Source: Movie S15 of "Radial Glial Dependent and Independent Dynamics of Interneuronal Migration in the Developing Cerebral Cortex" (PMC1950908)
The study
The authors film interneurons, which are born in the ganglionic eminence and enter the developing cerebral wall, in slices and in living embryos. They examine how these cells move within the wall and how they behave around radial glia.

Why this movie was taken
It is one of several movies of interneurons alone, filmed in different layers of the wall; this one is in the cortical plate. The tissue is a vibratome slice of embryonic day 16 cortex from Dlx5/6-cre-IRES-EGFP mice, in which only interneurons generated from the ganglionic eminence express EGFP (green). Radial glia are not shown. Slices were imaged soon after cutting on an inverted confocal microscope in a live-cell chamber. Single panel. Printed compass: Pia (brain surface) up, VS (ventricular surface) down, GE (towards ganglionic eminence) left, CX (towards cortex) right. The movie covers 5.2 h in 45 frames; the frame interval for this movie and the scale are not given, and no clock is visible in the first and last frames.

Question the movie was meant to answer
How, and in which directions, do interneurons move within the cortical plate?

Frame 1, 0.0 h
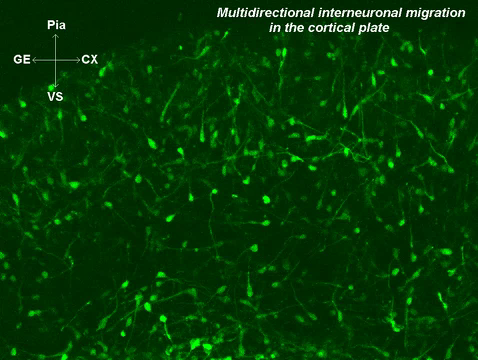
Interneurons born in the ganglionic eminence have already spread through this E16 cortical wall, and their varied shapes suggest that they are not following one common route. The Dlx5/6-driven EGFP fills their somata and processes; the radial glia and excitatory neurons that make up most of the surrounding tissue are unlabelled, so the dark spaces are crowded with cells.

In other work, these interneurons travel tangentially from the eminence in streams above and below the cortical plate, then turn into it. Each extends a leading process, often branched, that samples guidance cues; the nucleus then jumps forward as microtubule motors pull and actomyosin pushes from behind. Choosing one branch over another steers the cell.

Many somata here are teardrop-shaped with one long process, as expected of migrating neurons. Several processes point toward the pia, one long process descends toward the ventricle from a small soma in mid-field, and others run obliquely or parallel to the surface. Labelled cells crowd the deep edge of the field, probably near the lower stream. Some processes bend or fork, which may reflect exploration.

Polarity in a still cannot separate a leading from a trailing process; soma displacement over the coming hours will show true direction.

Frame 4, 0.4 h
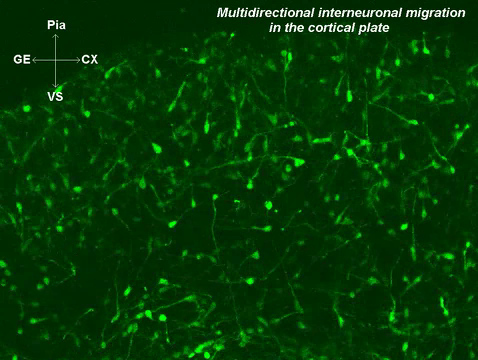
Interneurons here advance in bursts, and neighbours are already heading in different directions. One cell near the middle of the plate starts with a swelling in its process, ahead of the soma. The cell body elongates into that swelling and then rounds up there, carrying it toward the ganglionic eminence, and then it pauses. Other work would call this nucleokinesis: the centrosome and Golgi move into the swelling, microtubule motors draw the nucleus in, and actomyosin contracts behind it.

A deeper cell, with its process pointing toward the pia, waits, then moves its soma up that process and becomes rounder. A superficial cell also climbs toward the pia. These moves run against a slight slice drift toward the ventricle, so they are real.

Many neighbours only drift, including the cell with the long ventricle-directed process, which keeps that process without following it. A polarized shape therefore does not guarantee immediate travel; these cells are probably between nuclear jumps.

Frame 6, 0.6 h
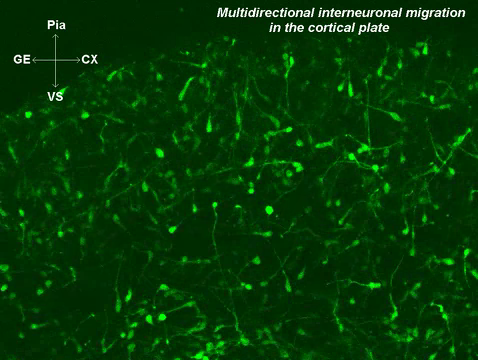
Interneurons within the same part of the plate keep translocating independently. One upper-plate cell holds its soma still, then stretches and jumps along its process toward the pia and the ganglionic eminence; a shorter hop carries a nearby superficial cell toward the pia. A deep cell instead climbs pia-ward in both halves of the interval, with its soma trailing a slender process. All three move against the continuing ventricular drift, which supports nuclear translocation and shows that pauses differ between cells.

Another mid-plate cell seems to be at a different stage: its process lengthens toward the pia and cortex, curving as it goes, while its soma merely drifts. It is probably probing a path before nuclear movement, though a process rising into the optical plane would look similar.

The cell with the long ventricle-directed process still has not followed it. No shared direction emerges, so local choices probably outweigh any plate-wide cue here.

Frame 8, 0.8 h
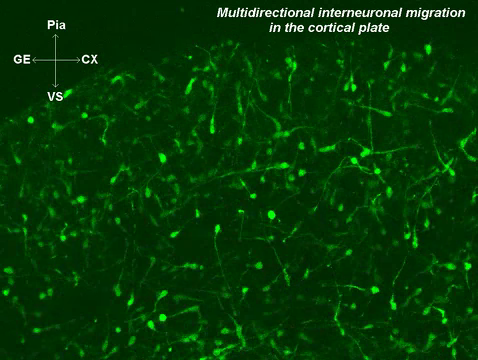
The cell with the long ventricle-directed process now commits to it, making a nuclear jump down into the deeper plate. Its small soma mainly drifts at first, then in the second half moves well beyond the slice drift and ends as a larger teardrop along the process. This process was therefore leading, and the earlier delay was probably a pause before nuclear traction.

Meanwhile, an upper-plate cell glides steadily toward the ganglionic eminence behind its process, and another with a very long process hops that way in the first half, then pauses. Ventricle-ward and eminence-ward moves thus coexist with the earlier pia-ward climbs.

Elsewhere a cell thrusts a thick process toward the cortex while its soma only drifts. A deep cell appears to lose its cortex-directed process as its soma tapers into the ventricle-directed one, perhaps selecting a branch, although a focus change could hide the first.

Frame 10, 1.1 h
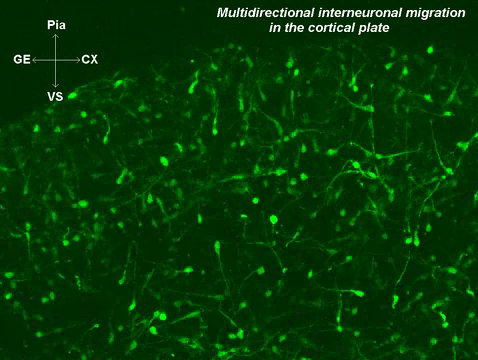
Two deep-plate interneurons make nuclear jumps almost together but in perpendicular directions, so each cell's own leading process, rather than a shared local flow, seems to set its course. The cell with the long ventricle-directed process, fresh from its first jump, hardly moves in the first half, then becomes a fuller teardrop and makes a second, somewhat shorter jump well beyond the slice drift. Jump, pause and jump follow within about a quarter of an hour. Nearby, a round soma held at the base of a ganglionic eminence-directed process also waits, then tapers and slides along it.

Tension probably builds on the nucleus during the wait, through microtubule traction ahead and actomyosin behind, until it releases as a jump; neither force is labelled.

An upper-plate cell instead advances toward the eminence in both halves, while two mid-plate somata shift that way only late, one elongating into its arched process. Eminence-ward moves show that entering the plate does not lock these cells into radial or cortex-bound travel.

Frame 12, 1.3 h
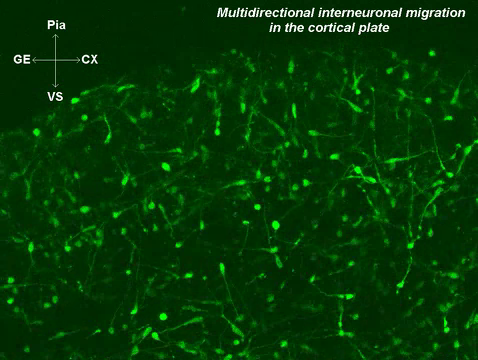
Four deep- and mid-plate interneurons now travel toward four different sides, each along its own process and with its own timing. One deep cell climbs pia-ward in both halves, shortening the gap to its process's upper reaches despite the ventricular drift. The cell with the long ventricle-directed process keeps descending, faster in the second half. Its neighbour slides toward the ganglionic eminence in the first half, then stalls with a small swelling just ahead of the soma, probably preparing another nuclear jump.

A mid-plate cell fills in the cortex-ward direction: its soma only drifts at first, then elongates and slides into a process that already pointed there. Process outgrowth can thus precede somal movement by a long pause, and the committed cells show no sign of reversing.

Near the field's centre, soma-like bodies appear where thin processes cross. They could be nuclei entering those processes, or cells coming into focus.

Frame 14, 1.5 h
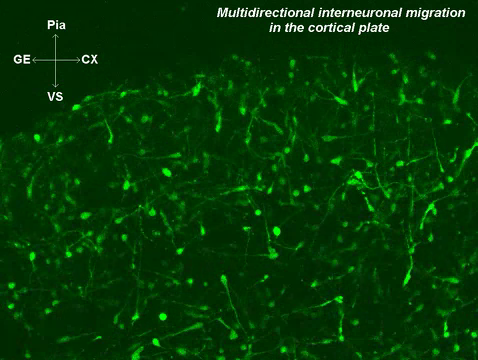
Interneurons keep jumping independently, and two deep-plate cells now come to overlap. One soma already sits where thin processes cross, with a process toward the ganglionic eminence. In the first half, a dimmer soma just below climbs against the ventricular drift until it lies on or beside the first, so together they look like one triangular body with processes facing the pia, the eminence and the cortex. Because two somata were distinct at the start, this apparent three-way fork is at least partly overlap, not one cell weighing three branches; whether the two touch is unresolved.

Other somata follow different timings. A deep cell below a long pia-directed process waits, then thickens into a teardrop and moves up it. An upper-plate cell likewise waits before sliding cortex-ward along its process, while another advances cortex-ward throughout and ends rounder. Between them, a cell moves toward the eminence in both halves; a thin, wavy strand toward the cortex may be its trailing process.

The long-observed ventricle-bound cell continues descending, at roughly twice the drift. Opposing moves this close together further weaken the case for one dominant directional cue.

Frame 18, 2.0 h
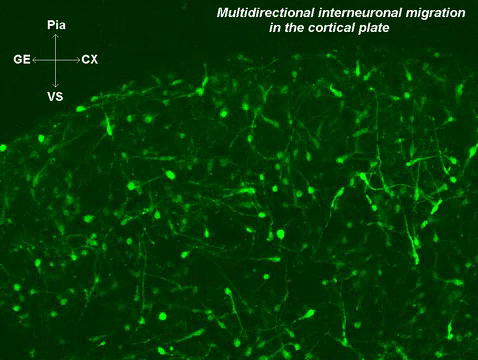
The two overlapping interneurons in the deep plate now separate. One soma narrows and climbs pia-ward, while the other stays near the junction and becomes a teardrop with a long process toward the ganglionic eminence. Neither visibly changes course at the crossing, so the encounter did not obviously steer them.

A deeper interneuron slides along its eminence-directed process against the slice drift, becoming a spindle and slowing late. Near a cluster of crossing processes, another soma thins, then reappears late as a long spindle in a process curving toward the ventricle and eminence. Its nucleus probably squeezes through a tight space between unlabelled cells, though a focus change could exaggerate the thinning.

The long-observed cell keeps descending, while a deep cell nearer the cortex side holds, then moves pia-ward along its long process and stalls. Opposite radial moves thus coexist, consistent with each cell pulling its nucleus along its own process.

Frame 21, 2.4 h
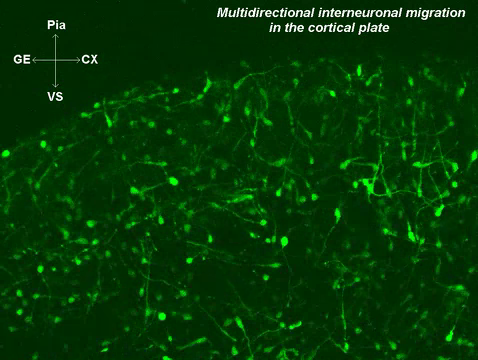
Interneurons on opposite courses are now pulling their cell bodies through the same deep patch of plate. One soma starts at the ventricular end of a long process and climbs pia-ward past a dimmer neighbour, against the drift. It moves fastest early, then slows as a full teardrop with only a short process visible ahead. The spindle from 2.0 h instead descends beyond the drift, its rear drawing in late to leave a compact soma behind a thin ventricle-directed process. This elongation followed by rear shortening fits nuclear traction and then probable actomyosin contraction behind, and supports real squeezing over a focus change.

Deeper, another cell waits, then slides toward the ganglionic eminence and becomes two-lobed, probably with its nucleus partly inside a swelling. The long-observed cell keeps descending, well ahead of the drift.

Near the crossing processes, a small soma climbs, pauses, then appears to merge with the cell above. Overlap is likelier than fusion, so what looks like contact there need not be adhesion.

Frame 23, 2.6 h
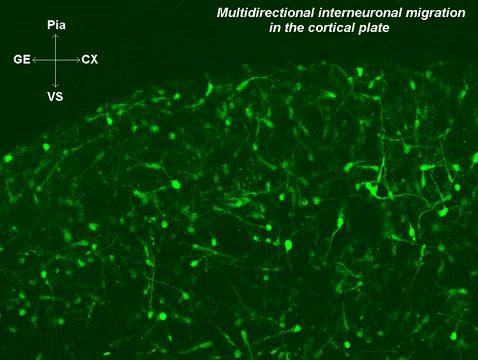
Interneurons in the cortex-side plate start fresh nuclear jumps while others pause, so each cell's cycle stays its own. One soma climbs its thin pia-directed process against the drift, faster in the second half, and ends as a spindle just beneath a cell lying parallel to the surface. The deep cell that stalled as a full teardrop at 2.4 h holds again, then narrows and climbs, leaving a small rear bulge. That stall was therefore a pause between jumps, probably while traction rebuilt. Its dimmer neighbour instead lengthens into a thin, cortex-directed process.

The former spindle keeps descending slowly and steadily, with what may be a tapered tail, or a faint neighbour, behind it. The long-observed cell also keeps descending, by nearly a soma length beyond the drift and with its process still ahead. Ventricle-bound travel is thus sustained in both cells, in small steps here.

Higher up, a radially elongated soma rises and becomes triangular, with a cortex-directed process now evident beside it. It may be opening a second route, though a neighbour's crossing process could look the same.

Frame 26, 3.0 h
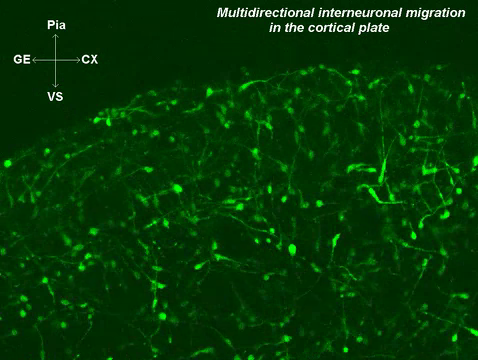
A deep-plate interneuron, probably the former spindle, shows how its earlier descent was achieved: it prepares the path, then moves the nucleus. A swelling forms in its ventricle-directed process while the soma behind mostly drifts and rounds. In the last third, about a quarter of an hour after the swelling appears, the soma elongates into it, well beyond the drift. In cultured Dlx5/6-EGFP interneurons, each nucleokinesis cycle likewise starts with such a swelling, into which the centrosome moves before the cell body follows (PMC7642122). Here that cargo, and actomyosin contraction behind, are inferred.

Near the crossing processes, two touching somata part. One draws its rear out of the junction, climbs pia-ward mid-interval and then nearly stalls; the other tapers into a cortex-directed process. Their clean separation supports overlap, not fusion.

Deeper, on the eminence side, a soma appears to slide quickly along its oblique process toward the eminence and pia, then slows. The long-observed cell jumps again early, slows, and then reaches the deep edge of the field, still following its ventricle-directed process.

On the cortex side, a curved process gains a round body at its ventricular end without lengthening, perhaps an arriving nucleus or a neighbour entering focus.

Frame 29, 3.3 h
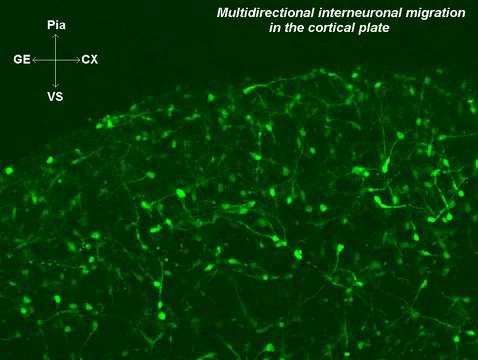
A cortex-side interneuron, the one that drew its rear out of the junction at 3.0 h, completes its nuclear jump and may then turn. Its long rear draws up toward the pia in the first third, against the drift, leaving a compact teardrop; this early rear shortening fits actomyosin contraction behind a lodged nucleus. It then only drifts, and late its soma tapers toward the cortex into an oblique process beside the radial one. That could be branch choice, but the oblique process ends at another soma and may belong to it.

The pia-climbing spindle of 2.6 h, now touching or overlapping the cell parallel to the surface, appears to slip past it and climb on, slowing late. That neighbour therefore did not stop it.

The round body that appeared on the curved process at 3.0 h now slides along it toward the pia and cortex, against the drift. This favours a real nucleus using that process as its leading one over a neighbour entering focus.

Deep on the eminence side, a teardrop cell slides quickly along its ventricle-directed process, then slows and rounds. Many somata elsewhere only drift, so jumping and pausing remain unsynchronized.

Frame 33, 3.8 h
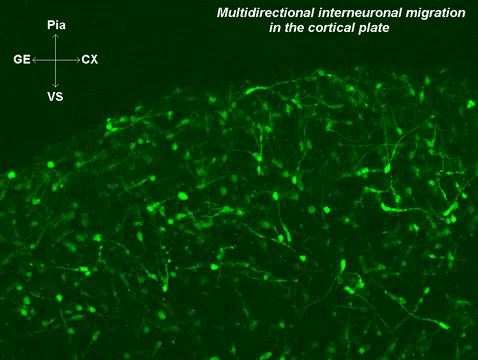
Interneurons keep making asynchronous nuclear jumps, now with the whole cycle visible in one mid-plate cell. Its soma stretches into a spindle and climbs its pia-directed process early, against the drift, then slows and rounds up, as expected if nuclear traction is followed by rear contraction. Near the crossing processes, another soma rounds at the base of a pia-directed process, then elongates into it late.

Deeper on the cortex side, the teardrop cell slides steadily toward the ventricle along its process and becomes a spindle. Just below it, a second soma holds, then moves toward the cortex and ventricle, while a third appears to travel the opposite way, toward the eminence. The bulb-shaped cell nearby narrows as its soma enters the bend of its cortex-directed process.

The forked cell from 3.3 h only drifts, but its oblique process now runs well past the other soma, so that process probably belongs to the forked cell. The radial strand is less certain, because a deeper neighbour sends a process up to meet it just below the forked soma. The fork may therefore be one cell's two branches or one branch lying over another cell's process.

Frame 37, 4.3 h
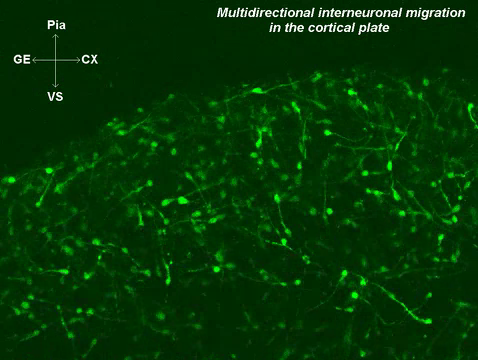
Interneurons now pass one another in opposite directions within the same patch of mid-plate. One soma slides toward the ganglionic eminence along its process, while a neighbour holds at first and then moves toward the cortex, fastest late. Just superficial to them, a third soma moves cortex-ward early, then slows as a teardrop close behind a bright round cell that merely drifts. Its process extends beyond that cell, so it probably follows its own path rather than the neighbour.

Two stacked upper-plate somata climb pia-ward early, then pause; deeper, a soma at the ventricular end of a long process waits and jumps pia-ward late. On the cortex side, another soma retreats toward the eminence and pia along a long process, fast then slow. The bulb-shaped cell appears to slide farther cortex-ward.

The forked cell prepares a jump into its oblique process: a swelling there brightens and advances ahead of the soma, while the soma itself stretches radially and rises only slightly, late. The swelling probably carries the traction machinery, so it predicts direction better than the soma's shape. These independent jumps fit locally timed nuclear traction within each cell, rather than a shared flow.

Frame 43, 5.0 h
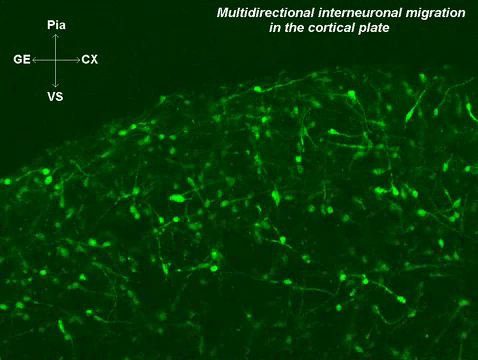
The forked interneuron commits to its oblique process, following the swelling seen at 4.3 h. Its soma moves into the thickened base of that process, then slides quickly toward the pia and cortex against the drift, ending as a long-necked teardrop well above its starting point. The radial strand stays behind, running to a deeper soma that merely drifts, so it probably belonged to that neighbour; the fork was then overlap, and no rejected branch is visible.

In mid-field, a deep soma holds, then climbs the strand toward another soma and ends against it. It may be using the other cell's process as a track, or simply overlapping it; contact is not resolved. On the eminence side, another teardrop likewise climbs to a soma near the surface.

Deep in the cortex-side plate, two somata instead move toward the eminence, one also rising along its process and becoming compact, the other elongating first, then rounding. Nuclear jumps thus remain multidirectional.

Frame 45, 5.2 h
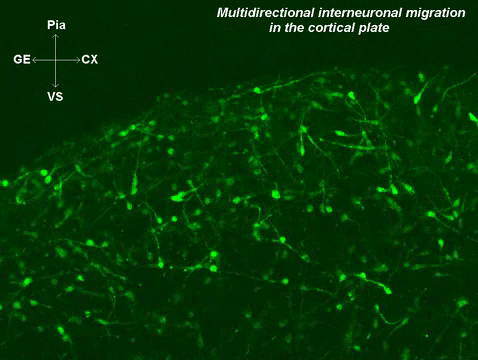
Interneurons finish the recording still making independent nuclear jumps, in nearly every direction, with little slice drift now to confuse the reading. The superficial long-necked teardrop, probably the former forked cell, rises a little, then jumps toward the pia and cortex as its neck shortens and its rear draws in. This supports a lasting commitment to that process.

A mid-plate soma waits and then slides cortex-ward late, while an upper-plate neighbour does so early and slows. Deep on the cortex side, a soma instead slides early toward the eminence and pia, then stalls short of the next cell.

Another round soma climbs and elongates below a junction, from which a thin process reaches farther toward the ventricle and cortex. That could be a newly extended branch, but a neighbour's process coming into focus is also possible.

Across the movie, local process choice and unsynchronized nuclear traction, itself inferred, explain the paths better than one plate-wide directional cue.

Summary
Interneurons from the ganglionic eminence, filled with EGFP, move through a cortical plate packed with unlabelled cells. Each cell extends a process, pauses, then carries its soma into it. In other work, microtubule motors pull the nucleus and actomyosin contracts behind it; neither is labelled here.

At 0.0 h, processes already point in many directions. By 0.4–0.6 h, some somata jump toward the eminence or pia while neighbours only drift with the slice. The cell with the long ventricle-directed process waits until just before 0.8 h, then descends in repeated jumps until it reaches the deep edge of the field near 3.0 h. At 1.3 h, four cells head toward four different sides.

At 2.0–2.4 h, cells on opposite radial courses share one deep patch; at 3.0 h, a soma enters a swelling formed ahead of it. At 4.3 h, mid-plate neighbours pass in opposite directions, and a swelling advances in the oblique process of the forked cell; at 5.0–5.2 h its soma follows toward pia and cortex. Jumps stay unsynchronized throughout.

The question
Interneurons move within the plate in bursts, along their own processes, toward the pia, ventricle, eminence, cortex and oblique directions. The movie answers direction clearly: the intervals ending at 1.3, 2.4 and 4.3 h show opposing or divergent routes in nearby cells, so slice drift cannot explain them all. In a rough automatic count of about 120 clear movers after drift correction, about a third went mainly toward the pia, slightly fewer toward the eminence, and about a fifth each toward cortex and ventricle. The count misses fast jumpers and cells that leave the plane or the deep edge, so the proportions are only a guide.

It answers the mechanism only partly. The intervals ending at 0.4, 0.8, 1.1, 3.0, 3.8 and 4.3 h show pauses, swelling or somal elongation, and jumps, but not the forces. Branch choice is weak evidence, because the forks at 1.5 and 3.3 h were at least partly or probably overlapping cells. Absolute speeds remain unknown without a scale, and the unseen radial glia could still guide some moves.

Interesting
First, a process can point the way long before its soma follows: the ventricle-directed one is present at 0.0 h, but clear somal descent starts only just before 0.8 h, after which jumps repeat with short pauses. In culture, interneurons from the same reporter line pause about half an hour between nuclear jumps (PMC7642122), so this first wait may be one long pause or a separate gate. I am confident of the delay, not the cause. Centrosome and myosin reporters, with blebbistatin, could test this.

Second, close neighbours take opposite courses (2.4, 4.3 h), some back toward the eminence. They may differ in guidance receptors or history, or simply be exploring. The divergence is secure; the explanation is a guess. Loss of CXCR4 lets interneurons leave their streams and invade the plate too early (PMC10538647), so longer tracking, followed by staining for subtype and such receptors, could separate these.

Third, some somata climb along strands and end against other interneurons (5.0 h), whereas another appears to slip past the neighbour it meets (3.3 h). Interneurons might use one another's processes as tracks or stop on contact. Confidence is low because overlap can mimic contact. Sparse two-label mosaics in thin optical sections could show contact, and ablating the neighbour could test its role.

